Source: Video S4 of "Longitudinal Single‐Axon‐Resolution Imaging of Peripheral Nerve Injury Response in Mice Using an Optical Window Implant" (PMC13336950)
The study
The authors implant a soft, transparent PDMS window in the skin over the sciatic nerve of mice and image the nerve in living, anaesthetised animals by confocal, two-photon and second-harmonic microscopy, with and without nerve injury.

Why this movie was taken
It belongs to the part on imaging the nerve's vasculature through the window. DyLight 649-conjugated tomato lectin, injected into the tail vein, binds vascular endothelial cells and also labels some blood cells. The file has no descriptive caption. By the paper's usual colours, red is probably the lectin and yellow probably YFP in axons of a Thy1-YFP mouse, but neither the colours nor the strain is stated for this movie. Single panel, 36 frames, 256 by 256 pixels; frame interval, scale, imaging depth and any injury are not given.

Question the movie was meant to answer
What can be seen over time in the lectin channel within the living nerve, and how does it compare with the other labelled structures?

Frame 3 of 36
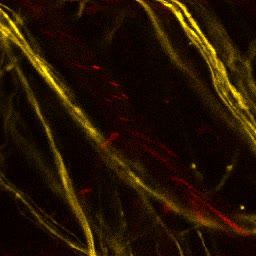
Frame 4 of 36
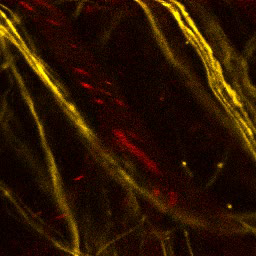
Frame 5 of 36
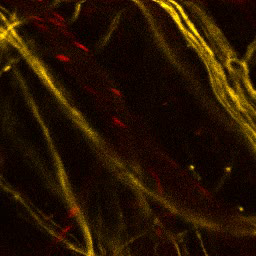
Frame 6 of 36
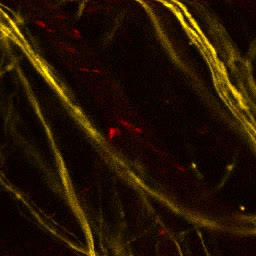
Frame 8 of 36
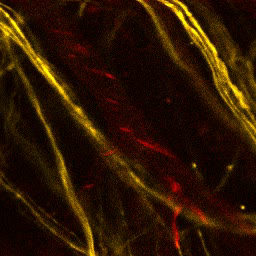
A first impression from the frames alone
Opposite tilt of the branch rods suggests that the second branch diverges from the broad vessel if the scan runs downward. Frames: rods at the branch mouth in frames 3 and 36 tilt the opposite way to the lumen streaks, and the frame 29 trace bends from the lumen onto the branch course. Inference: by the same scan geometry, the sideways velocity is reversed in the branch, while the component along the slow scan keeps its sign. With a top-to-bottom scan, cells leave the broad vessel, a diverging junction expected of an arteriole. With a bottom-to-top scan, they enter it, as expected of a venule. One piece of metadata could therefore decide between feeding and draining.

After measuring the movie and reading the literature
Blood probably leaves the main vessel at branch
At one vessel junction in a living mouse nerve, the slant that laser scanning gives to moving blood cells flips between a broad vessel and its left side branch, and breathing movements caught partway through the scan suggest that blood runs out of the broad vessel into that branch, as in a feeding arteriole.

No scan metadata, line scan or wall marker is available, so the direction of flow below is an inference about one junction in one movie.

A broad lectin-filled vessel crosses the nerve from upper left to lower right and gives off two limbs on its lower-left side. The first reader saw that rods at the mouth of the left-hand limb slant the opposite way to the streaks in the broad vessel. The reversal is real. In 28 frames free of breathing movement, 186 of 190 streaks above the junction slant down-right, and 44 of 45 in the branch slant down-left. The mouth itself is weaker: 13 of 18, with frames 3 and 36 lying near the vessel axis.

Slow elongated cells would lie along their vessel. These streaks lie 30 to 40 degrees flatter. A model of cells moving while the image is built row by row gives such long, flat streaks when blood moves with the slow scan and faster than it. Against the scan, no more than 0.42 of randomly oriented cells would show the observed sign. Blood therefore probably moves along the slow scan in both limbs, the step the first reader assumed.

Everything then hangs on which way the scan ran, and breathing offers a clue. The tissue shift grows down frame 4, then decays down frame 5 and down frame 21. The lower parts of frames 5 and 21 resemble the residual shift left after breaths, seen in 4 of 6 following frames, and not the state before breaths. That fits a top-to-bottom scan, also the usual convention. The evidence is thin: only 2 of 6 breaths are usable, the onset before frame 21 must be abrupt, the jump between frames favours downward only slightly, and two broader tests did not decide.

I put a diverging junction at 83%: blood leaves the broad vessel here, as expected of an arteriole. A venule with an upward scan remains the main rival. Streaks closer to the axis below the branches suggest slower flow there, but a merging junction would look the same.

The paper says only that blood flow can be tracked and that respiration shifts focus; its supplement text has nothing on flow, and no figure files were available. The nearest work, in mouse ear skin, already reads speed, direction and vessel type from distorted red-cell images. What is left as new is the reading of this junction and the use of breathing to infer scan direction. Scan metadata and line scans in three limbs would settle it.

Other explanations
1. Upward scan (or reversed playback), so the branch drains into the vessel, a venule. For: no metadata; calm-frame and phase tests do not exclude it; frame 21 onset is abrupt if read downward. Against: frames 4-5 would be two movements in two frames, and frames 5 and 21 would start in the post-breath state. About 10%.
2. Slow or stationary elongated cells. For: rods of frames 3 and 36 lie nearer the local axis; 5 of 18 mouth rods have the other sign. Against: 44 of 45 branch streaks share a sign about 40 deg flatter than the axis, and local brightness does not persist between frames (lag-1 r -0.17 to 0.05 at mouth and branch). About 4%.
3. Branch flow against the scan, into the junction. Against: the model gives the observed sign in at most 0.42 of randomly oriented cells, and axis-aligned elongated cells come out too stubby, 1.3 to 1.6 against 2.4. About 3%; deformable cells not modelled.
4. Diverging but not an arteriole, for example an anastomosis. Untested. About 6%.
5. Axon bleed-through or compression. Green was subtracted; the tilt is confined to lumens. About 1%.

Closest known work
PMC6048163 (opened, passages), nearest: RVDM in mouse ear skin. Same: red-cell images stretch or shrink with scan speed, flow speed and angle, and a single frame gives velocity and direction for identifying vessel type; flow against the scan shrinks the image. Differs: known scan settings, skin, not nerve; breathing is not used to find the scan direction in the passages read. Left as new: the flow reading of this one nerve junction, and breathing as the clue to scan direction.
PMC6610068 (opened, passages): same size law, D*Vscan/(Vscan-V). Differs: one-dimensional line scans in brain.
PMC7758475 (opened, passages): mouse sural nerve line scans, 0.12 to 7.25 mm/s, mean 2.77. Differs: single-file vessels, no junction direction from tilt.
PMC13289718 (search listing only): correction of rolling-shutter motion; general principle.

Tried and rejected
Calm-frame continuity of row displacement: no preference between scan directions. Phase folding of breathing: weak downward preference on rows, none better than ignoring intra-frame time, reversed on columns. Shift tracking in fully displaced frames 10, 15, 26, 32: hits the search limits with low correlation in most bands, so 4 of 6 breaths carry no usable direction. A cell lingering at the apex: no persistence (lag-1 r -0.06). Frame 7 forked trace at the apex: one frame, not used. Flow balance from widths: width measurement failed in the lower limb (10 px for a visibly broad lumen). Absolute speed: no scale or frame interval. Other side branch: unreadable.

